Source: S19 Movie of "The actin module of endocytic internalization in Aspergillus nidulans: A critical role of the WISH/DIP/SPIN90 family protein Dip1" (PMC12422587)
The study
The authors use fluorescent F-actin reporters and gene deletions in the filamentous fungus A. nidulans, whose tubular cells (hyphae) grow at the tip, to study how actin works in endocytosis.

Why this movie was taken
It belongs to the analysis of cells lacking Srv2/CAP (srv2Δ; the on-screen label spells it "svr2"), a protein known to speed depolymerization of actin filaments at their pointed ends. The cell, called a germling on screen, expresses Lifeact-GFP, which labels F-actin. Single panel, apparently inverted grey, so dark means more signal. The cell lies horizontally, with the tip labelled at the right. The printed word "worms" is the authors' name for certain elongated F-actin structures; cortical actin patches are the sites of endocytosis. Filmed at 1 frame per second. The clock runs from 00:00 to 05:50; the caption reads it as min:sec, which fits the frame rate, although the on-screen text says sec.msec. No scale bar is visible.

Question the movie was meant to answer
How are F-actin structures distributed along a cell without Srv2, and how do they behave over time?

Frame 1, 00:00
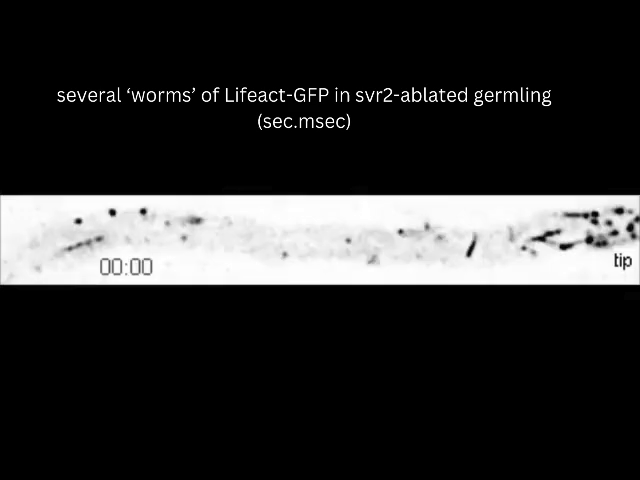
This germling grows by delivering secretory vesicles to its tip, partly along formin-built actin cables. In A. nidulans, endocytosis just behind the apex retrieves membrane and proteins, which keeps them polarized. At each endocytic site, Arp2/3 normally builds a short-lived branched F-actin patch that helps pull the membrane inward against turgor. The patch is then dismantled, and its actin is reused. Srv2/CAP works with cofilin in this recycling: in vitro it speeds subunit loss from pointed ends and helps recharge ADP-actin with ATP (PMC6876572). The movie asks where F-actin accumulates without Srv2, and whether it still turns over.

Polarity is at least partly retained here, since Lifeact-GFP patches crowd into the tip region and are sparse along the rest of the cell. In budding yeast, by contrast, loss of Srv2 depolarizes patches and diminishes cables (PMC5014199). Thick, elongated structures, probably the authors' "worms", lie just behind the patch cluster, one ending against patches and others meeting at an angle. A short rod lies obliquely farther back, and a thinner, beaded filament sits far from the tip, near several strong patches. Worms alone do not mark this cell as abnormal: in the study's other movies, wild-type hyphae have them too, and a formin mutant (sepA1 at 37 °C) lacks them. They may therefore be formin-dependent bundles that slow disassembly preserves, although patch-derived actin could feed them. Lifeact reports F-actin without revealing its nucleator, and one frame cannot show lifetimes or movement.

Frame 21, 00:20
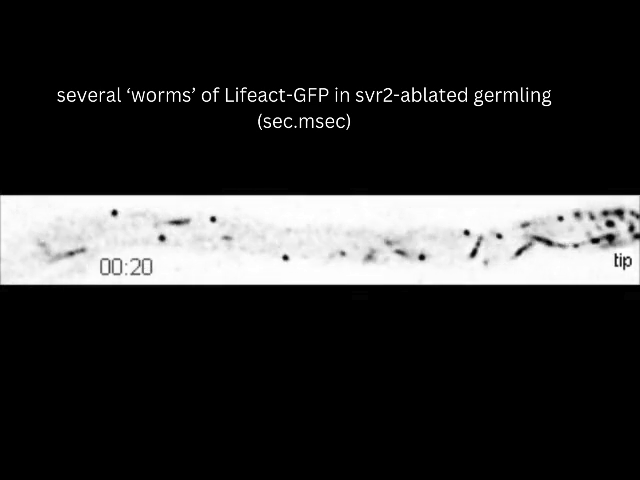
Actin still turns over in this germling, but at very different rates from one structure to the next. The cortical worm that ended against patches is largely lost by 00:06, while the angled structures beside it reorganize. By 00:10 a longer curved worm reaches toward the tip patches, and by 00:16 it looks continuous with one. At 00:20 its tipward part has thinned and broken up, and another segment meets its rear end at an angle. Polymerization, end-to-end joining or bundles sliding into focus could each lengthen it.

Farther back, the oblique rod holds its place for all 20 s, and the beaded filament persists while drifting slightly away from the tip. Several patches there vanish within about 6 s and others appear, although one spot lasts throughout or is replaced in place. Losing Srv2 therefore does not freeze F-actin. Cofilin or other factors probably still dismantle it, with some bundles lasting longer than many patches.

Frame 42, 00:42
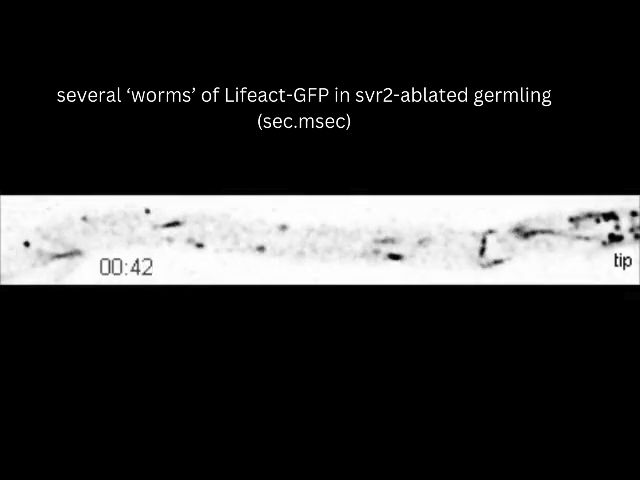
Worms near the tip now behave as separate, mobile actin bundles. The rear segment of the angled pair detaches from the long worm by 00:24 and swings away from the apex. By about 00:30 its rear end lies against the lower end of the oblique rod, forming a V. By 00:42 this segment has faded and the rod has thinned and become beaded. Motor pulling, treadmilling or cytoplasmic movement could shift whole bundles. The V may be mere overlap rather than a crosslink.

The long worm keeps a thick rear part and a thin tail toward the tip patches, while its rear end spreads into a diffuse tuft, perhaps splaying filaments. Two other patches disappear within seconds: one below this worm peaks at 00:34 and is gone by 00:42. In contrast, F-actin extends rearward along the cortex from the tip cluster at 00:38–00:42, consistent with patch-derived overgrowth, though patches lining up could look alike. Far back, one worm moves tipward, tilts and then retreats, while the beaded filament persists.

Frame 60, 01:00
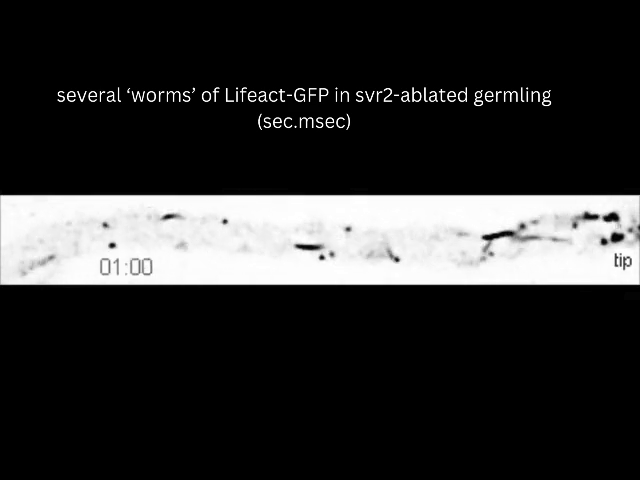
The germling now builds or gathers F-actin into a thicker worm behind the tip, so loss of Srv2 does not simply leave old bundles behind. The diffuse rear tuft of the long worm compacts into a dense rod by about 00:48, more consistent with bundling than splaying. The rod then roughly doubles in length by 01:00, mainly at its rear end, while its front end retreats less. This combines lengthening with some movement away from the apex; polymerization, filament recruitment or sliding into focus could contribute. The tipward tail stays thin and intermittent. As the worm reaches the top of the oblique rod, that rod fades, perhaps through merging, disassembly or tilting.

Mid-cell, another worm appears between 00:50 and 00:54 and remains at 01:00, from rapid assembly or arrival in focus. Tipward of it, a spot lasts all 18 s, ending with an oblique F-actin tail, which fits slow patch dismantling. The cortical extension at the tip shortens into clumps by 01:00, so it too turns over.

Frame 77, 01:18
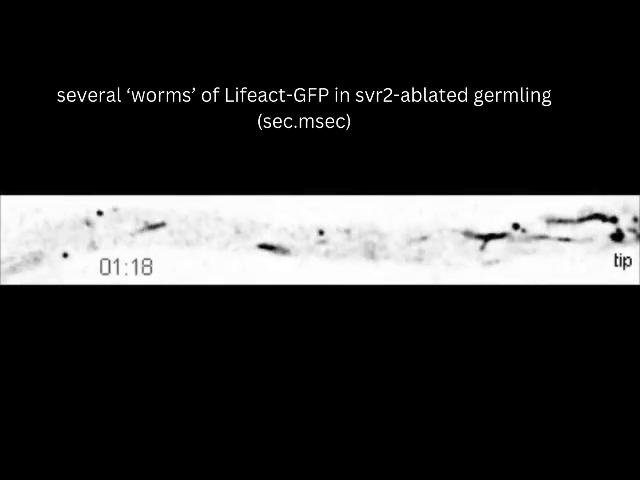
Worms now travel away from the tip, while patches nearby keep their own endocytic timing. The mid-cell worm moves rearward by about one body length in 18 s, pausing near 01:12–01:14. It bends and tilts but keeps roughly its length until its tipward end fades at 01:18. A cortical patch just tipward appears by about 01:06 and holds its place along the cell, so whole-cell drift cannot explain this. Motor-driven sliding, cytoplasmic flow or balanced treadmilling could.

That patch shifts slightly inward at 01:18, as expected if actin accompanies an internalizing vesicle. The earlier spot with the oblique tail is gone by 01:04, and another patch near the worm lasts only seconds.

Behind the tip, the thick worm's rear end passes beyond its oblique side arm, which stays nearly in place, suggesting sliding or rearward growth. At the apex, the cortical F-actin extension re-forms as a long, wavy worm continuous with the patch cluster, strengthening the case for outgrowth or bundling from endocytic actin.

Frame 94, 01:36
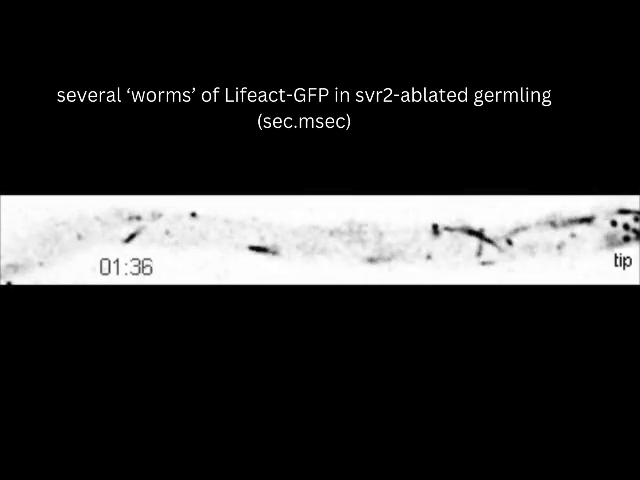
Worms and patches at the tip now come apart, which suggests that a worm can outlast its link to endocytic actin. A gap separates the wavy apical worm from the patch cluster by 01:20 and widens by 01:24. The worm then breaks up to little more than a spot by 01:28, yet a tapered rod is back by 01:36, still detached. Reassembly, rebundling or return to focus could explain this. Meanwhile the large apical clump resolves into discrete patches, one part fading to a haze, so tip actin is still dismantled.

Behind the tip, the thick worm pivots across its nearly fixed side arm. Its rear end thins toward a cortical spot present since 01:28, perhaps an attachment or mere overlap.

The mid-cell worm largely stalls. It is sharp along its full length by 01:24, blurs at 01:28 and sharpens again, so its end fading at 01:18 was probably defocus. The neighbouring patch that shifted inward is gone by 01:20, about 14 s after appearing, consistent with internalization and actin disassembly.

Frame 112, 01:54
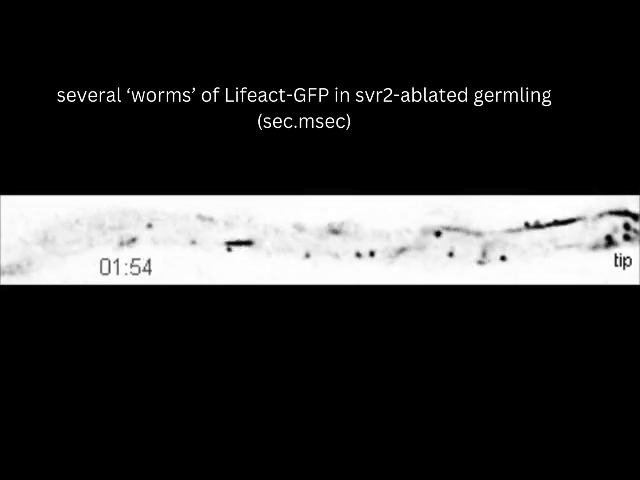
One worm wanes while another brightens, so the cell is losing or loosening F-actin bundles and gathering new ones at the same time. The thick worm behind the tip loses its tipward half by 01:44 and is a faint strand with a rear spot by 01:54, while its side arm persists, weaker. Filament loss, unbundling or defocus could each thin it. The apical worm, diffuse at 01:48, is a dense rod at 01:50 and longer at 01:54, with a knobbly rear half, perhaps as spots join it or patches overlie it. Its thin tail runs back to the fading worm, so actin could pass between them, but nothing shows that transfer.

Farther back, a thin filament extends from a cortical patch by 01:44, nearly reaches the fading worm's rear end at 01:48, and breaks up by 01:54. This suits outgrowth from endocytic actin, though chance contact remains possible.

The mid-cell worm blurs, then returns sharp at 01:50 and slides rearward again, so it was probably only out of focus. A patch near the side arm lasts at least 16 s.

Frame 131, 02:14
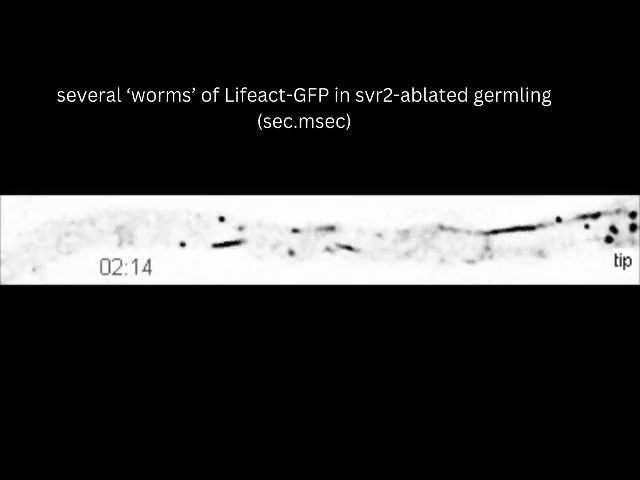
Worms now appear to form at the tip and then travel away from it. The apical worm slides rearward until about 02:04, then largely stalls with its rear end where the side arm meets the faint remnant of the older worm, possibly a crosslinked junction. Its knobs are lost, so they were probably overlying patches or spots that merged.

The cortical F-actin at the apex follows: it separates from an apical patch by 02:08, thins and shifts rearward, while a cortical patch between the two worms stays put from 02:04. That fixed patch argues against whole-cell drift; motor-driven transport, treadmilling or retrograde flow remains possible.

On the opposite cortex, a diffuse extension from the tip patches detaches by 02:00, is a compact short rod at 02:04 and is gone by 02:14. This fits endocytic actin being bundled after release, then disassembled, although focus could contribute. Without Srv2, some worms are therefore short-lived.

Mid-cell, the older worm creeps rearward, and two short worms appear tipward of it after 02:08, so the tip may not be the only source.

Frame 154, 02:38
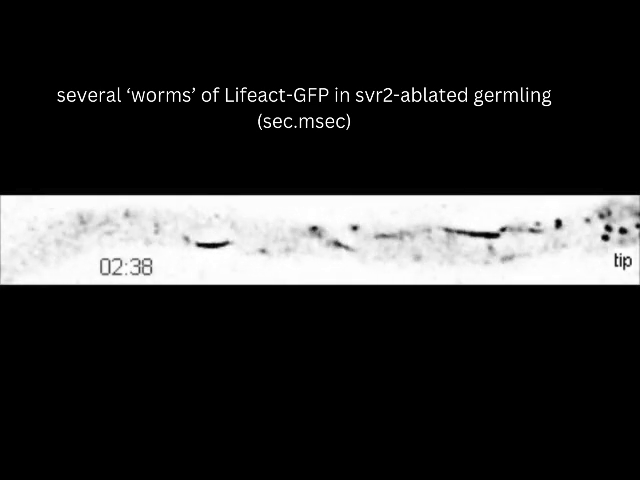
Worms here can join end to end, so fusion, and not only polymerization, may lengthen them. The detached cortical F-actin at the apex slides rearward quickly until about 02:22, passing a nearly stationary cortical patch, and becomes continuous with the worm ahead of it. A clear gap now separates this compound bundle from the tip patches. The bundle keeps moving away from the apex, and its rear end passes the fading side arm, so any junction there did not anchor it. From 02:28 its tipward half thins and fragments while the rear stays dense, suggesting local disassembly or unbundling, although defocus could contribute.

The stationary patch persists throughout, unusually long unless a new patch replaces it in place.

The older thick worm behind the tip has probably not been fully dismantled. Its faint remnant stretches rearward from the compound bundle at 02:18, retreats from the apex and sharpens into a thin filament by 02:30–02:34. A spot lies on this path at 02:26–02:28, but the faint band was there before it, so outgrowth from a patch is not needed to explain the filament.

Mid-cell, the older rearward-moving worm stalls until about 02:28, then slides on and bows. Of the two short worms tipward of it, one is lost by 02:22 while the other persists.

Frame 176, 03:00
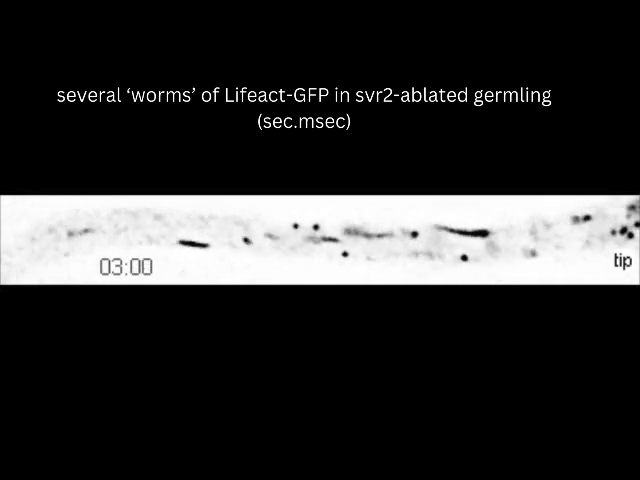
Different parts of one worm now have different fates: its tipward half is lost while its rear half survives. At 02:42 the compound bundle behind the tip is dense along its whole length, so its fragmentation by 02:38 was probably defocus or quickly reversed thinning, not lasting disassembly. From 02:44 the tipward half thins and shortens, and between 02:48 and 02:52 it almost vanishes. It is still absent at 03:00, while the rear half stays sharp and nearly in place. This suggests severing or depolymerization at the joint, though tilting out of focus remains possible. The long-lived cortical patch leaves its place by 02:42, just as a knob caps the worm, so it may have joined the worm or simply been dismantled.

Patches appear on both cortices, and a clump behind the apex lasts about 16 s, then resolves into two dimmer spots.

Mid-cell, the faint band left by the earlier thick worm keeps retreating from the apex as a broad, diffuse bundle. The older mid-cell worm stalls until 02:44, then slides rearward at nearly constant length. Far back, a cortical worm sharpens at 02:44, creeps away from the tip and is nearly gone by 03:00, showing that worms also arise or surface far from the tip.

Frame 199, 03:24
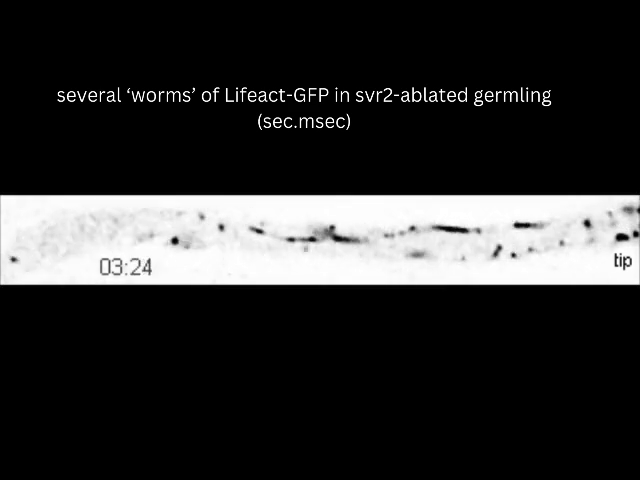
The worms mid-cell now link into one chain and then partly separate, so their joints look reversible. A short rod and the diffuse bundle just tipward of it, probably the remnant of the first thick worm, sharpen and become continuous by 03:16. F-actin that had thinned almost to nothing can thus become a compact worm again. By 03:20 the rod reaches farther rearward, and at 03:24 a gap opens beside a small tuft at the junction. Weak crosslinking with the rod pulled away would fit, as would local filament loss or overlap. A cortical patch above the rod disappears by 03:12 as a spot appears on the rod, possibly endocytic actin joining it.

The older, rearward-moving worm, dense until 03:08, blurs and collapses to haze and a spot by 03:24. Its long persistence may be ending in disassembly, though tilting or defocus remains possible.

Behind the tip, the thick worm survives, while a transverse arm from its tipward end lasts only about 4–8 s. Nearer the apex, diffuse F-actin beside a pair of patches at 03:10 drifts rearward, away from them, and is a dense worm by 03:20. Bundling after release from the patch region, or a bundle rising into focus as it moves, would both fit.

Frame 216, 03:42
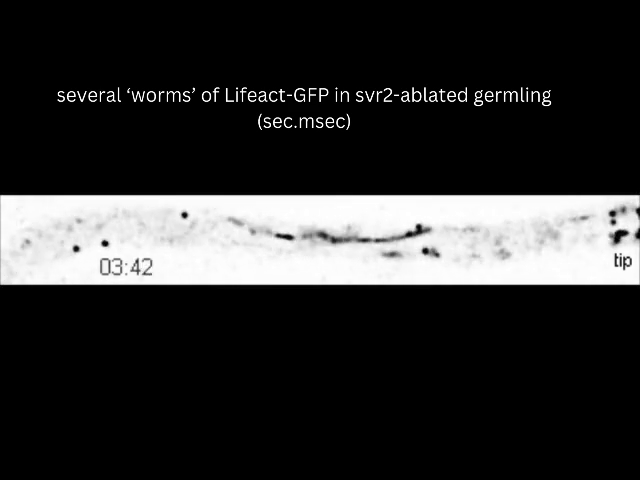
The separate worms now align into one long F-actin chain, supporting reversible end-to-end joining. By 03:30 a thin strand bridges the gap between the thick worm behind the tip and the mid-cell chain. The thick worm slides rearward and tilts along this strand, while the mid-cell gap seen at 03:24 closes as its rod moves rearward and becomes dense by 03:32. Crosslinking of overlapping bundles along a shared rearward path would fit, though polymerization could also fill the gaps. By 03:42 the dense segments are thinner, so filaments may be spreading or being lost.

The newest worm near the tip shrinks to a spot by 03:30 and is gone by 03:36, and a short oblique rod also fades, leaving the region behind the apex almost worm-free. The older mid-cell worm has not returned, strengthening the case for disassembly.

Tip patches remain clustered. A cortical patch behind them vanishes between 03:36 and 03:38, after at least 12 s; another, beneath the chain, gains a tipward tail by 03:42, possibly outgrowth.

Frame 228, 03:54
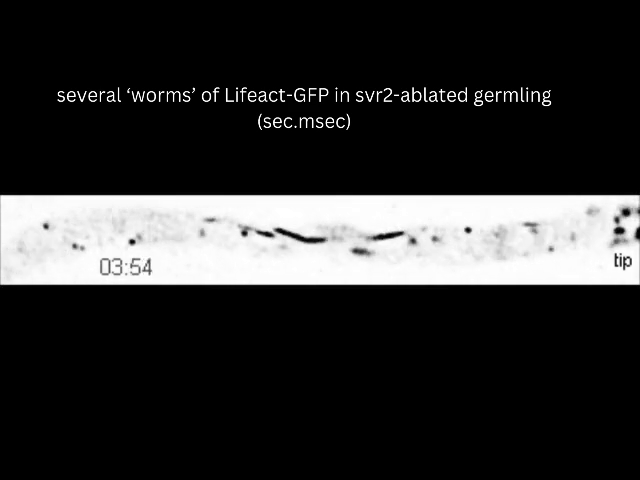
The linked chain breaks and its remains condense into separate worms, so this end-to-end joining lasted only seconds. The middle strand thins at 03:44 and is largely lost by 03:46. Severing, depolymerization or filaments drawn into the two flanking bundles would all fit, and the bundles do become denser. On the rear side, overlapping pieces compact into one bent rod by 03:52, consistent with lateral bundling.

The tipward worm first touches a cortical patch, but the patch stays put until 03:52 as the worm draws back and then slides rearward. Their contact was therefore not a firm attachment. By 03:54 the patch has disappeared, with a spot nearby deeper in the cell, perhaps the same endocytic actin internalizing. A short worm beneath also slides rearward and sharpens.

The patch below the chain loses its tail by 03:44, weakening my outgrowth reading; a spot then lies farther inward as haze remains. Other patches fade and appear within seconds, while the tip cluster persists.

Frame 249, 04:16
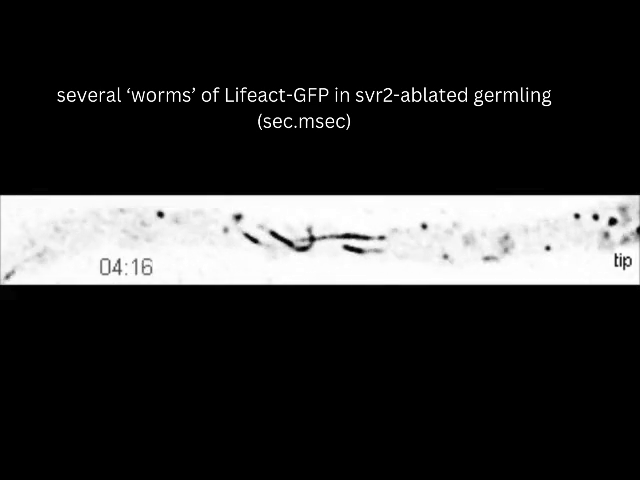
The two worms mid-cell reconnect, so their joints can re-form after breaking. From 03:56 the tipward worm slides slightly rearward and sends a thinner strand toward the bent rod, whose near end extends upward by 04:02. As the gap narrows, the rod's bend sharpens into a hook by 04:04, and the strand reaches the hook by about 04:10. Buckling under compression would fit, but so would local pulling or curved growth. At 04:12 the hook's raised end gives way to separate spots, perhaps severed fragments or overlying patches. By 04:16 the strand meets the rod again, now with a short transverse spur, suggesting crosslinked overlapping bundles.

The short worm beneath slides only slightly rearward and gains a faint tipward tail, while a thin oblique filament at the rear of the chain shortens into a compact rod by 04:16, consistent with bundling.

Patches keep their own turnover: one tipward of the chain, present since 03:48, fades by 04:10 after about 22 s, unless a second patch took its place near 04:00. Behind the apex, cortical patches accumulate from 04:06 to form a row, while some of the tip cluster fades to haze by 04:16, through disassembly or defocus.

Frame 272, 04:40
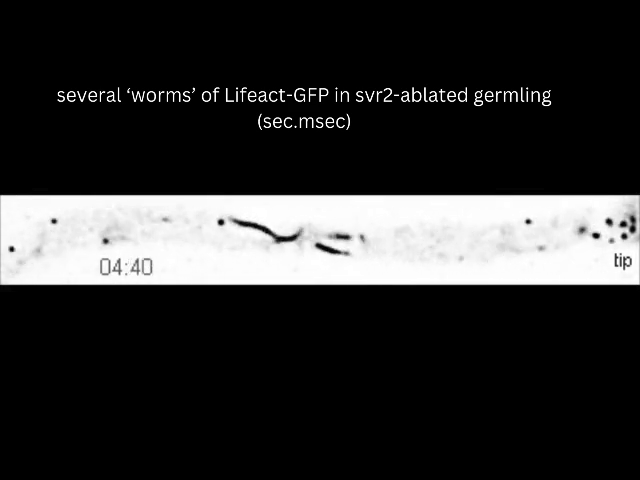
Mid-cell F-actin is regrouped rather than simply lost: the bent rod joins a neighbour behind it while its link to the tipward worm fails. The compact rear rod closes its gap with the bent rod, and by 04:24 the two form one curved worm, consistent with bundling of overlapping ends. Its connecting strand, continuous at 04:20, fades and is gone by 04:40, so the re-formed joint again lasts only seconds. The tipward worm then shortens to a dense piece with a small fragment ahead, fitting severing or depolymerization, although tilting is possible.

A patch above the bend holds still from 04:24 to 04:28, then a spot, probably the same one, moves inward to the strand's path by 04:36. By 04:40 it is not separate, having merged with the tipward worm or been dismantled. Another patch, present from 04:28, touches the long worm's rear end and shifts rearward with it at 04:40, perhaps attached.

Tip patches are again numerous and discrete, so endocytic actin assembly continues there; their earlier haze was not a lasting loss.

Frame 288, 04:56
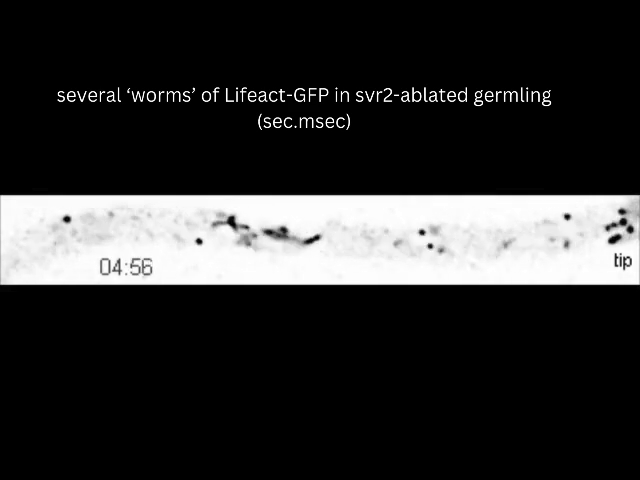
The largest mid-cell worm now comes apart, so even a long, dense bundle can break up within about 4 s without Srv2. It keeps its length until 04:50, although diffuse F-actin has spread from the bend since 04:46–04:48, as if filaments were splaying. By 04:52 the worm breaks at the bend, and by 04:56 its rear part is a clump with thin strands. Severing by cofilin and loss of crosslinking would fit, though tilting could exaggerate the speed.

The lower worm is not lost with it. Sharp until 04:52, it slides rearward at 04:54 and by 04:56 has probably reached the place vacated by the long worm's tipward half, where it looks clumpy beneath a spot. The short tipward worm tilts and is displaced after it. That short piece can be followed back, with changes in length, to the bundle that condensed near the apex at about 01:50, so this F-actin has outlived the typical patch many times over.

The patch at the long worm's rear end seems to merge with it at 04:48 but is separate again at 04:50, weakening the idea of firm attachment.

Endocytic turnover continues: a cortical patch behind the tip holds still until 04:48, shifts inward and rearward at 04:50 and is gone by 04:52, consistent with internalization. New patches appear mid-cell, and the tip cluster persists.

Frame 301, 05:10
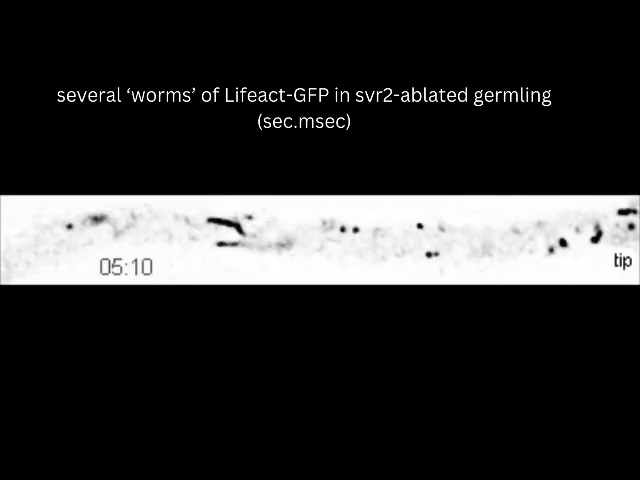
Separate worms mid-cell regroup into a compact bundle, so F-actin from the break-up is partly reused rather than all disassembled. By 04:58 the middle clump has sharpened into a straight rod, probably the former lower worm, which slides rearward and overlaps the long worm's rear fragment by 05:02–05:04. At 05:06 a thin tipward end and a short arm still protrude; by 05:10 they are one smooth, bent worm. Motor-driven sliding followed by lateral crosslinking would fit well, though overlap in projection could contribute. A spot meets the rod's tipward end at 05:00 and is no longer distinct by 05:04, perhaps incorporated or dismantled.

Not everything is salvaged: the small tilted rod on the tipward side shortens and fades to haze by 05:08, more than three minutes after its bundle condensed near the apex. A separate rod below the bent worm sharpens from diffuse F-actin.

At the tip, part of the patch cluster merges by 05:06 into an elongated clump that shifts rearward until 05:10, possibly a nascent worm leaving endocytic sites. A cortical patch farther back stays put from 05:00 to 05:08, arguing against whole-cell drift.

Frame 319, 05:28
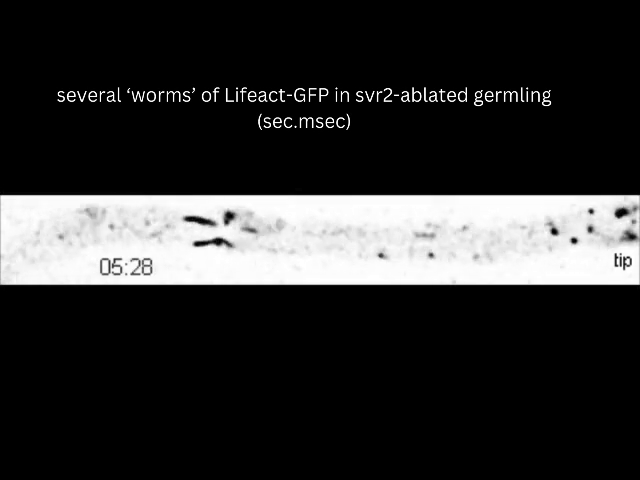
The joint within the bent worm fails, and its dense rear part slides away from the tip. Its tipward end draws into a knob by 05:12, and diffuse F-actin spreads beside it from 05:16. By 05:22 a straight rod lies behind a wedge-shaped clump. The rod then moves farther rearward while the clump stays in place, widening the gap. Severing or crosslink loss would explain this.

The lower worm also slides rearward, most clearly between 05:18 and 05:22. A cortical patch behind the worms holds its place until 05:24 and is gone by 05:28, so the worms probably share motor-driven transport or cytoplasmic flow. The lower worm thickens as the haze tipward of it fades, consistent with bundling or refocusing, and by 05:28 has a longer, kinked tipward end.

At the tip, the elongated clump resolves into separate spots by 05:16, weakening my nascent-worm reading. Patches continue to turn over behind the apex, so endocytic actin assembly persists.

